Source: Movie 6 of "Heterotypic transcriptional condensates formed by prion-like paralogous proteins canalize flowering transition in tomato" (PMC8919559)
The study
The authors study related tomato ALOG proteins (TMF and its family members, TFAMs), which contain prion-like disordered regions. They combine mutant plants with tests of how the proteins behave in cells and as purified proteins in solution.

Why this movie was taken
It is one of three matching photobleaching (FRAP) movies, for TFAM1, TFAM2 and TFAM3; this one is TFAM3. There are no cells: GFP-TFAM3 was made in E. coli, purified and diluted into Tris buffer (pH 7.4) with salt, where it forms droplets. Green is GFP fluorescence, so it shows where the fusion protein is. The centres of large droplets are bleached with a laser and then followed by confocal microscopy. Single panel. White curved arrows are drawn on three droplets, presumably the bleached ones (not stated). Scale bar 10 µm. Frame interval, total time and the exact protein and salt concentrations are not stated for this movie; no clock is printed.

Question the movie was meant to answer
After part of a GFP-TFAM3 droplet is bleached, does fluorescence in the bleached spot change over time, and if so how fast and how much?

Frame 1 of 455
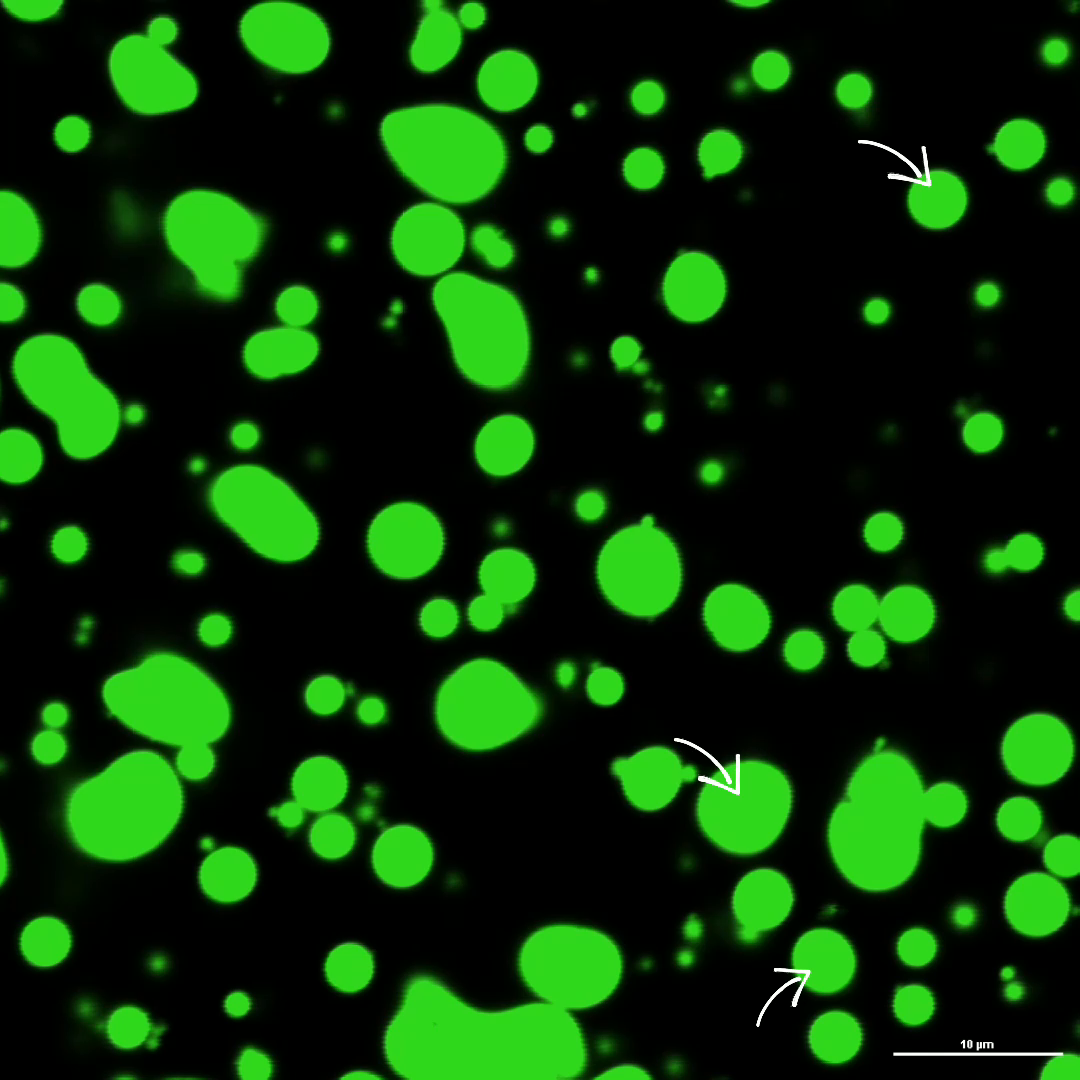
Purified GFP-TFAM3 has separated from the buffer into a protein-rich condensed phase, with no cell machinery to help it. Proteins with prion-like disordered regions commonly condense through many weak, short-lived contacts between chains, and TFAM3 probably does the same. GFP fluorescence fills the droplets while the surrounding buffer is almost dark, so the protein is strongly concentrated in the condensed phase.

Many droplets are round, as expected when surface tension shapes a liquid. Others are peanut-shaped or lobed, and several touch while keeping distinct outlines. These look like partly completed fusions, which would suggest a viscous or partly gelled material, but one frame cannot separate slow fusion from arrested sticking or from spreading on the glass.

FRAP will test whether molecules move inside this phase. Bleaching permanently darkens GFP without removing the protein, so recovery requires unbleached molecules to arrive from the rest of the droplet or from the dilute phase. A mobile interior should refill; a cross-linked one should keep its dark spot.

The three arrowed droplets, about 4 to 6 µm across, are still evenly fluorescent, so this appears to be the pre-bleach state. Their signal is clipped at the display maximum, which hides internal differences and means the true starting brightness is unknown, so any later percentage of recovery would be an upper estimate.

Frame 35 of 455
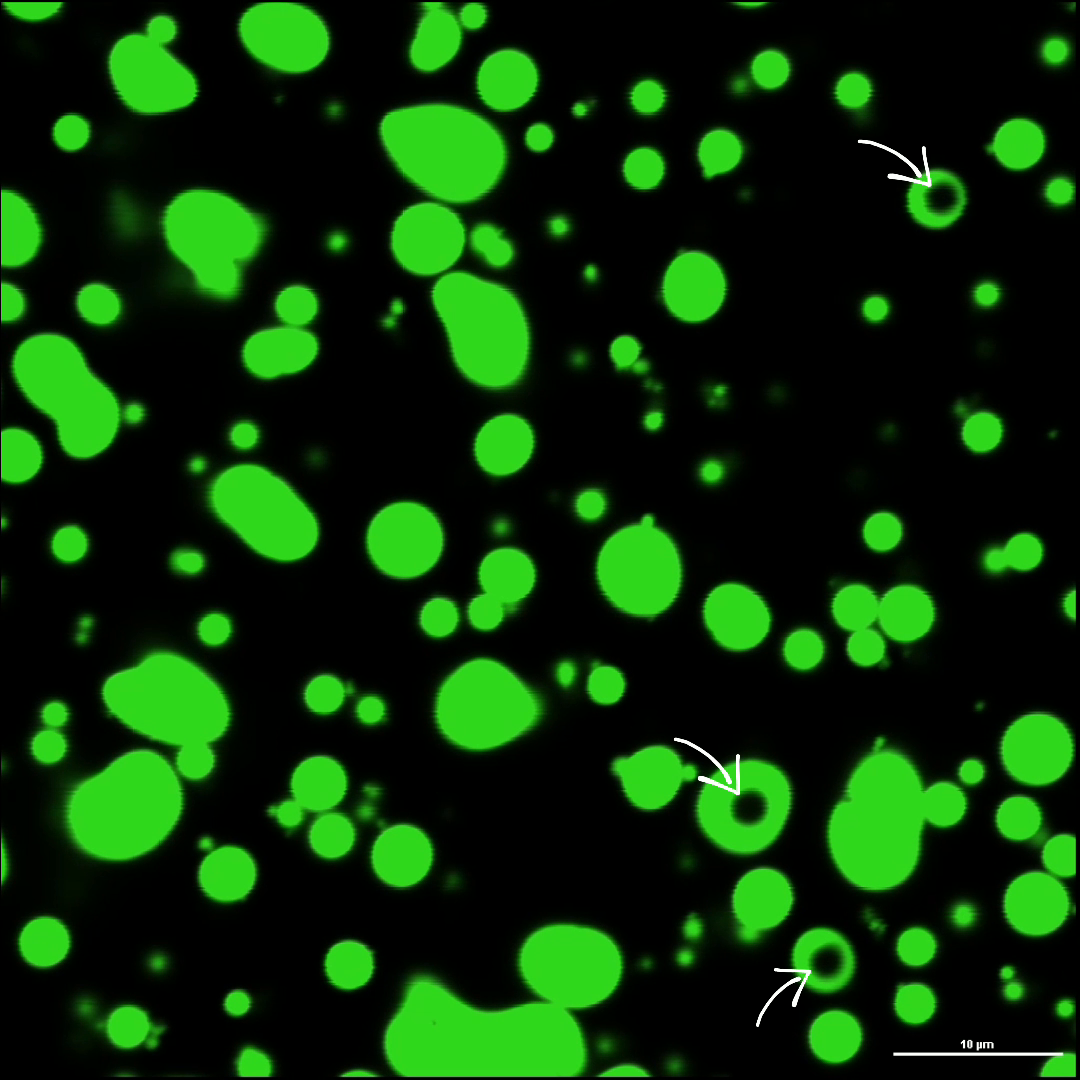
The GFP-TFAM3 inside the droplets is mixing, but only a little. All three arrowed droplets were bleached between frames 4 and 5, confirming what the arrows mark, and each now has a dark core about 1.9 µm wide inside a bright shell. The cores still look dark, yet in all three the bleached zone has already regained about 4 to 5% of its displayed loss. The rise is strongest at the core margin, which is softening inward as slow diffusion from the shell would make it. Bright protein lies only about a micrometre away, so supply is not the limit; contacts between chains probably make the phase very viscous or partly gelled. Without a frame interval there is no rate.

The outlines of the bleached droplets stay put, which fits loss of fluorescence rather than loss of protein. Touching neighbours also remain separate, weakly supporting slow fusion. A small droplet that appears beside the large lobed one probably settled into the focal plane.

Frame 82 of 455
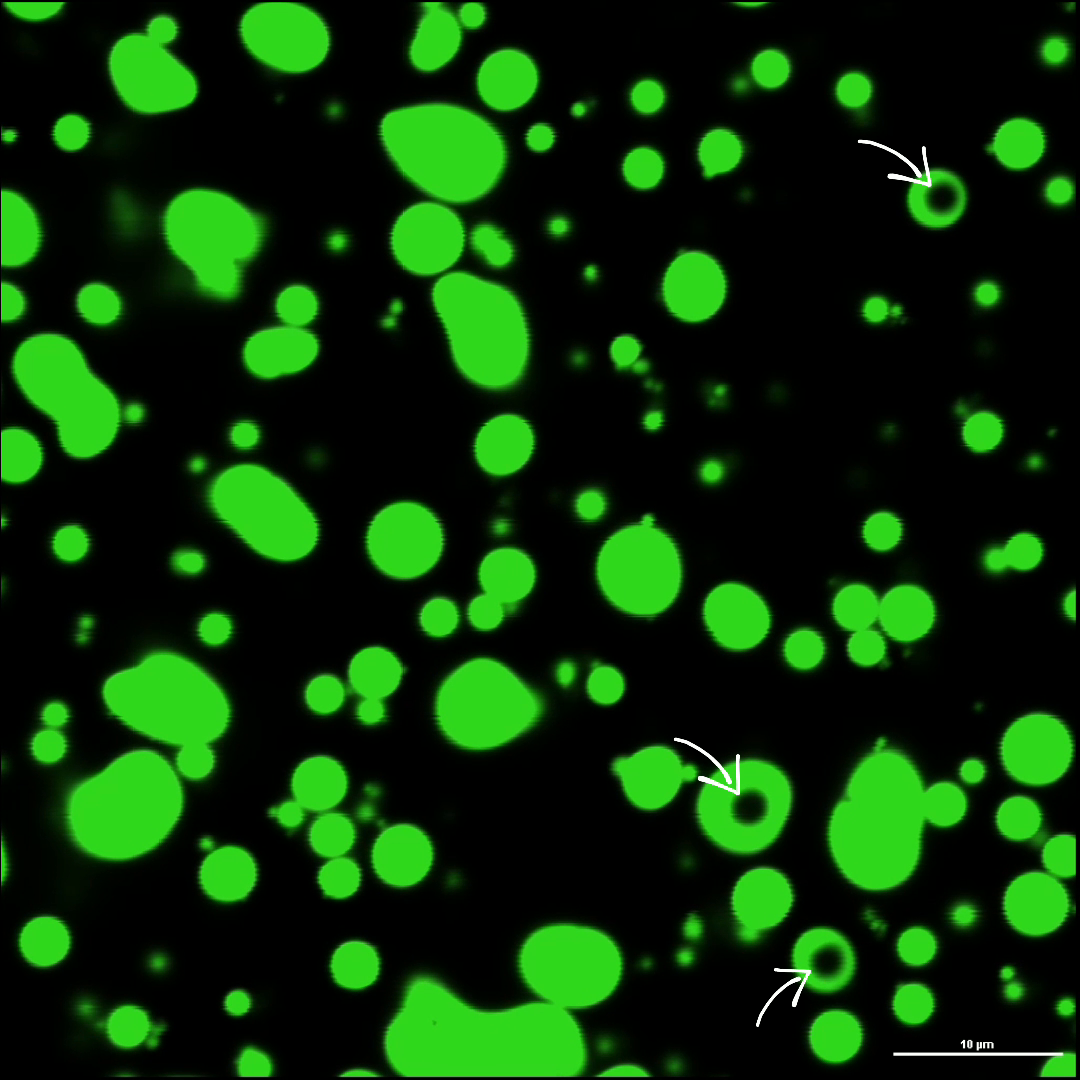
The GFP-TFAM3 inside the bleached droplets keeps exchanging very slowly. The three bleached zones have now regained about 7 to 8% of their displayed loss, and the darkest part of each core has narrowed by about 0.13 to 0.15 µm since the bleach, to between 1.3 and 1.5 µm. The gain per frame is already smaller than just after bleaching, as expected when protein diffuses in across a boundary. The cores still look dark by eye, so long-lived contacts or high viscosity must hold most of the protein back.

The droplets themselves can move. Two, roughly 2.5 to 3 µm across, arrive in the focal plane. One joins a pair of smaller droplets and shifts around its neighbour before coming to rest; the other settles against a cluster. They appear at nearly full size within a few frames, so they probably sank from the solution above rather than growing in place.

Both newcomers then rest against their neighbours with separate, round outlines and no visible smoothing of the junction. These new contacts suggest that coalescence is slow here, in line with the slowly filling cores. However, so few frames of contact cannot rule out later fusion, and a thin film of buffer or a height difference could also keep them apart.

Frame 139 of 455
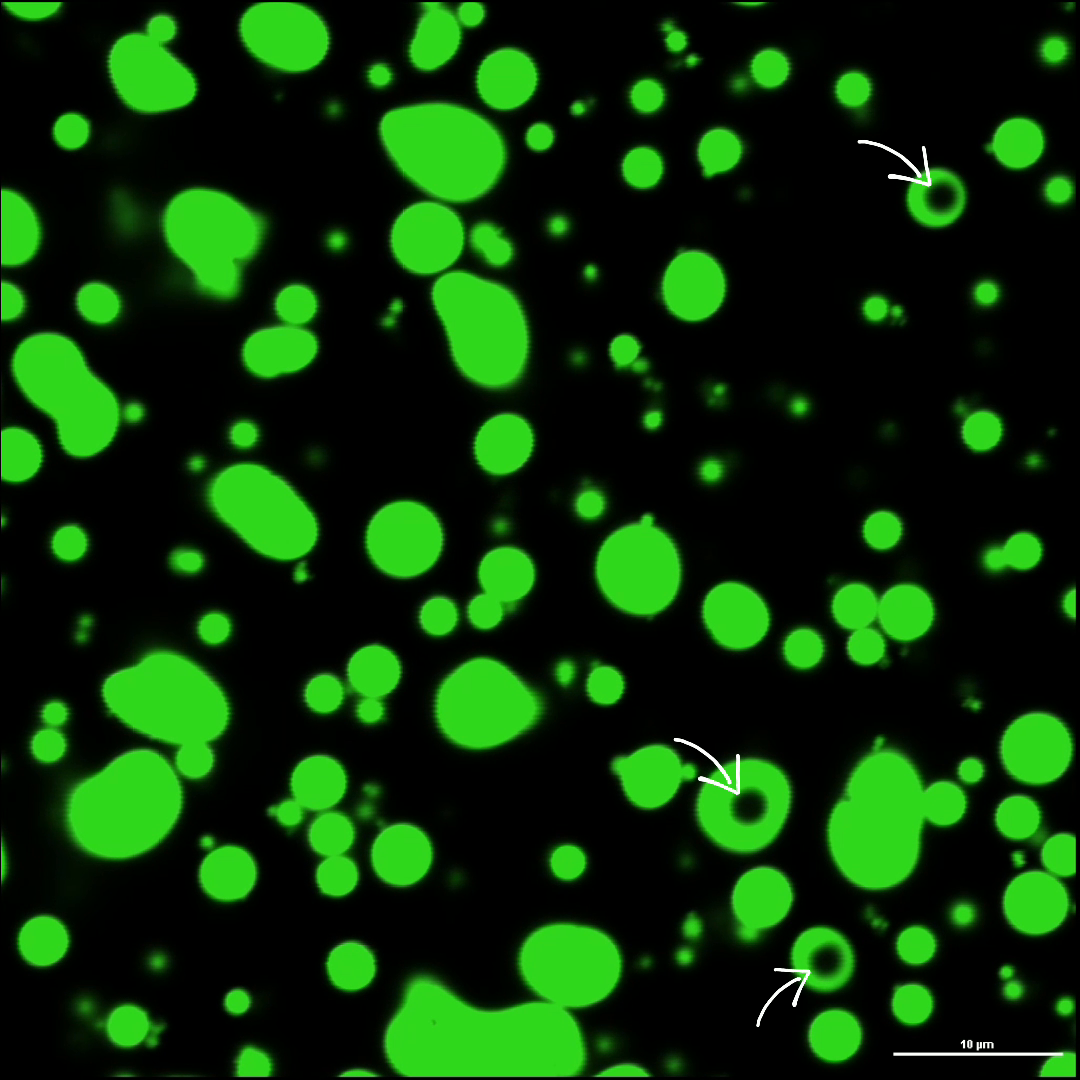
The GFP-TFAM3 inside the droplets continues to creep into the bleached cores. The three bleached zones have regained about 10 to 12% of their displayed loss, and their margins are blurring inward: the darkest part of each core has shrunk from about 1.5 to 1.6 µm just after bleaching to about 1.3 to 1.4 µm. Slow diffusion should blur and narrow a core before filling it, and that is the pattern here. A simple brightening of bleached GFP in place would lift the whole core more evenly. Most of the displayed loss nevertheless remains.

The shapes, by contrast, are static. The large lobed droplet beside a bleached one keeps its notch, and the tight cluster of three keeps separate outlines with no widening neck. Surface tension is therefore not visibly reshaping these droplets on this timescale, as expected of a very viscous phase, though adhesion to the glass could also hold shapes.

More droplets arrive, including one just over 2 µm wide at nearly full size. Two smaller ones look distorted on arrival, then round once still, probably because they moved during the scan. This again favours settling over local growth.

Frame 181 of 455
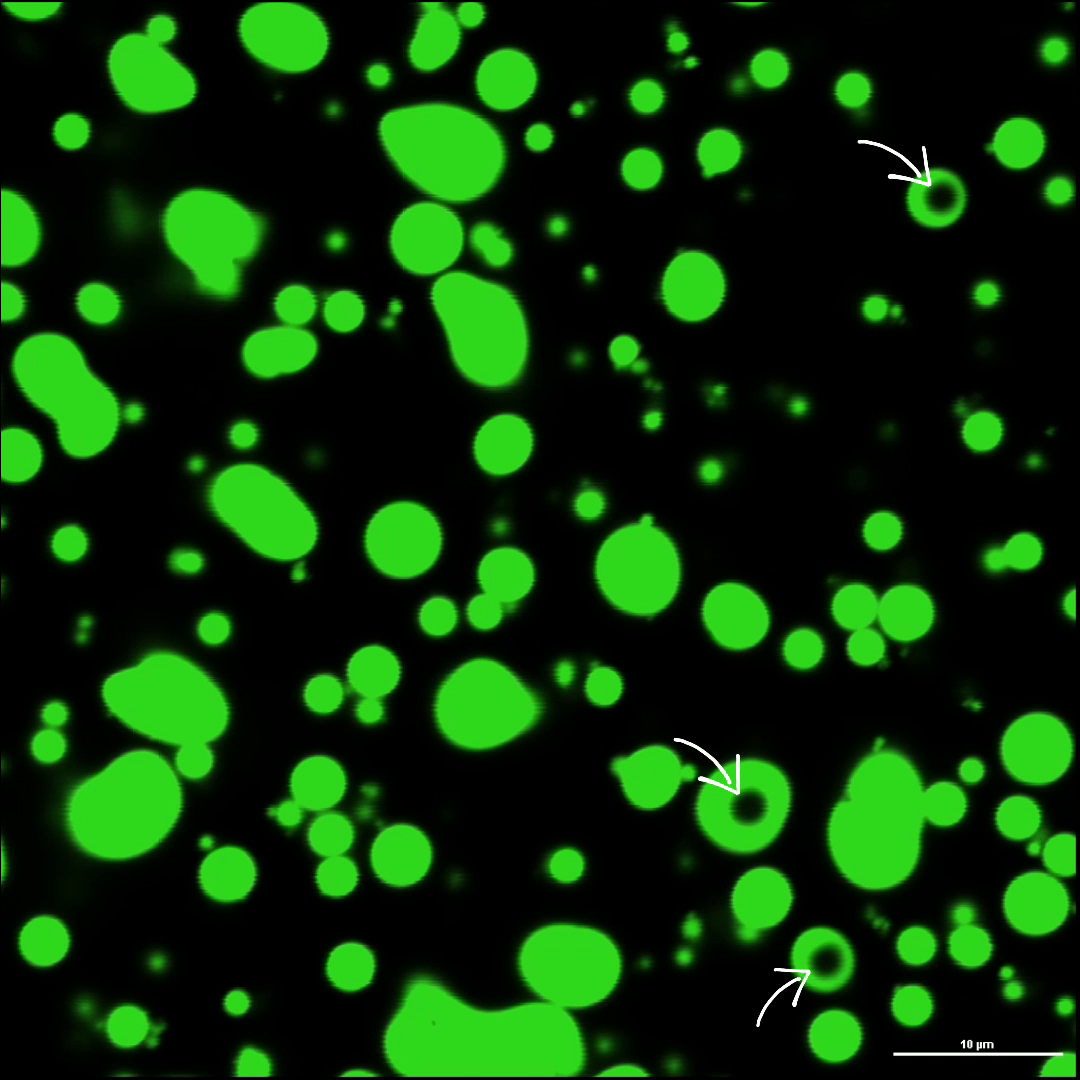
The GFP-TFAM3 in the bleached droplets is still seeping inward, more slowly than at first. The bleached zones stand at about 11 to 13% of their displayed loss, only about a percentage point above frame 139, with a slightly narrower dark centre. The slowing fits diffusion into the core, where the concentration step flattens with time, although a mobile minority nearing exhaustion would look similar.

The suspension is still sedimenting, and the droplets bob before they land. One comes into focus at about 2.2 µm at frame 158, almost fades out by frame 162, then returns as a disc about 2.4 µm wide by frame 166, shifts sideways, and nearly stops beside the touching pair. A profile that swells and shrinks so fast reports a droplet moving up and down through the focal plane, not condensation in place. A second, similar droplet appears late next to a small out-of-focus one, near the lowest bleached droplet.

The first newcomer stops with a narrow gap to its neighbour, so the glass probably holds it. Such adhesion could also keep neighbours apart and preserve shapes, which makes the lack of fusion weaker evidence for a stiff interior than the slow filling of the cores.

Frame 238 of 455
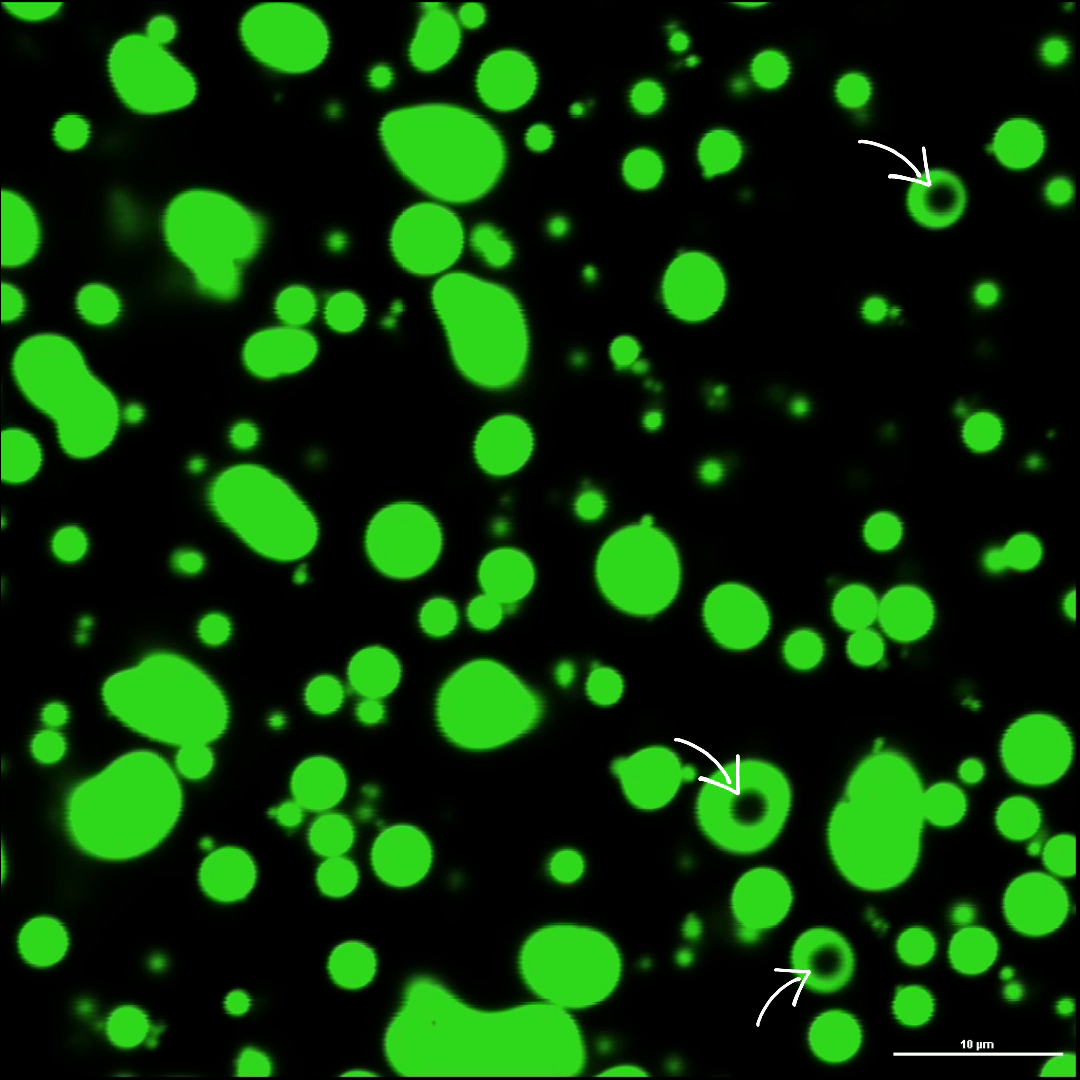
The GFP-TFAM3 network is slow rather than locked: just past the movie's midpoint, the bleached zones have regained about 11 to 15% of their displayed loss. The dark centres are narrower, now about 1.2 to 1.4 µm against about 1.5 to 1.6 µm after bleaching, so protein from the shells is still reaching them, ever more gradually.

Whole droplets stay mobile only until they lodge. The late newcomer near the lowest bleached droplet jostles by about a micrometre while its profile swings between about 2.0 and 2.8 µm, then holds position and size from about frame 200. This fits a droplet bobbing in depth over the last distance to the glass. It ends close to its neighbours but does not fuse.

Small droplets beside much larger ones also persist. If protein passed readily through the buffer, small droplets should lose it to large ones (Ostwald ripening). Those about a micrometre wide or less have lost only a few percent of apparent width, which imaging-induced fading could explain because they are not clipped. This suggests little transfer, either because few molecules leave the condensed phase or because the dilute phase holds little protein, though slow ripening is possible.

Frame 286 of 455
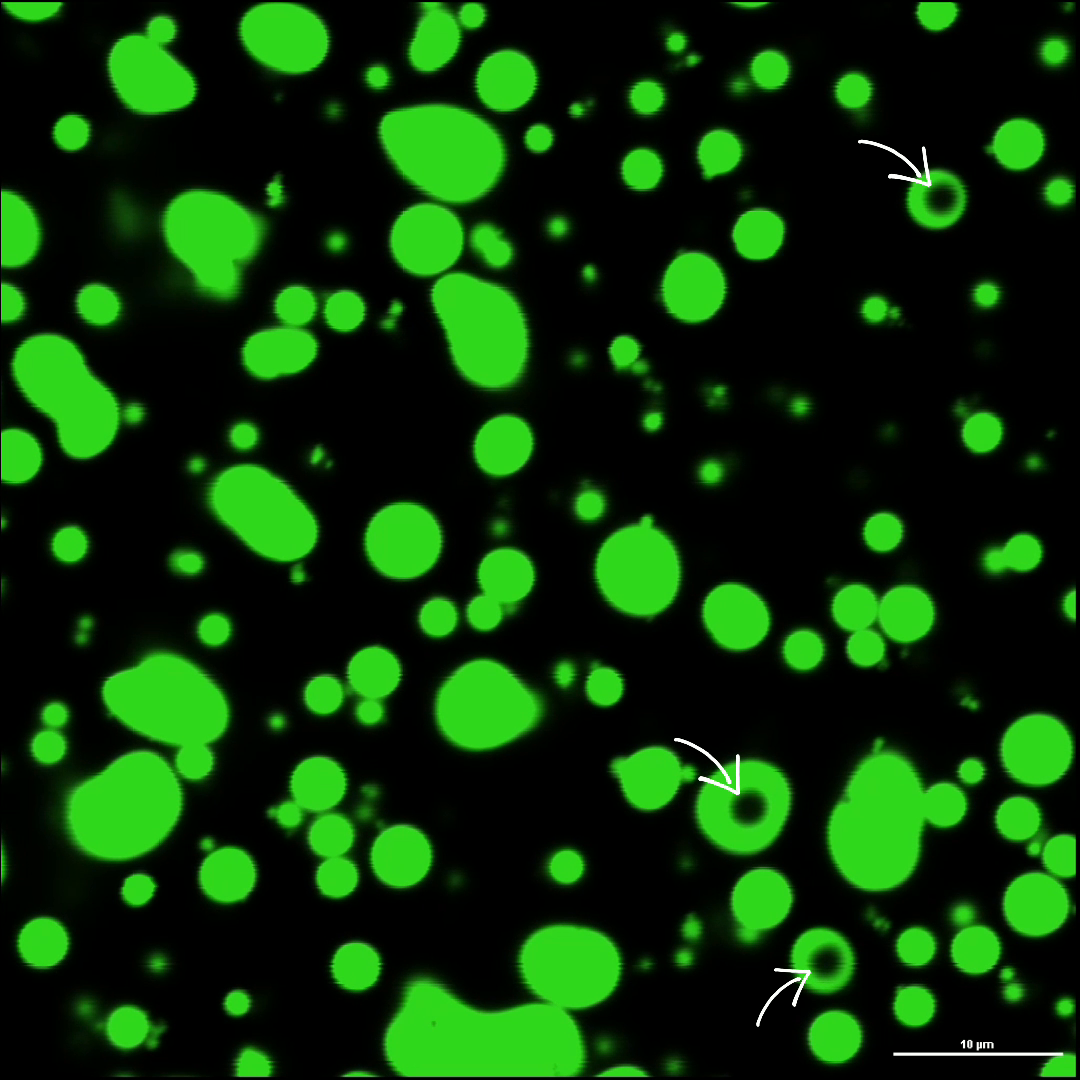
The GFP-TFAM3 inside the bleached droplets mixes only grudgingly: across another 48 frames the bleached zones gain about one percentage point, reaching about 12 to 17% of their displayed loss. The largest bleached droplet lags behind the other two. The cores remain plainly dark well past the movie's midpoint, so most of the protein has not exchanged on this timescale, probably because long-lived contacts make the phase very viscous or partly gelled.

Condensed protein keeps arriving from above. Three isolated droplets, about 2 to 3 µm wide, are absent or barely visible at frame 278 but near full size by frame 286. The largest stands clear of its neighbours, so fusion in this plane did not make it; settling remains the best explanation.

Smaller, lumpy bodies also appear beside the large droplets and shift between frames. They may be clumps of tiny droplets that stick without coalescing before they lodge on the glass, which would point to slow fusion independent of glass adhesion. However, a single droplet moving during the scan could look similarly broken up.

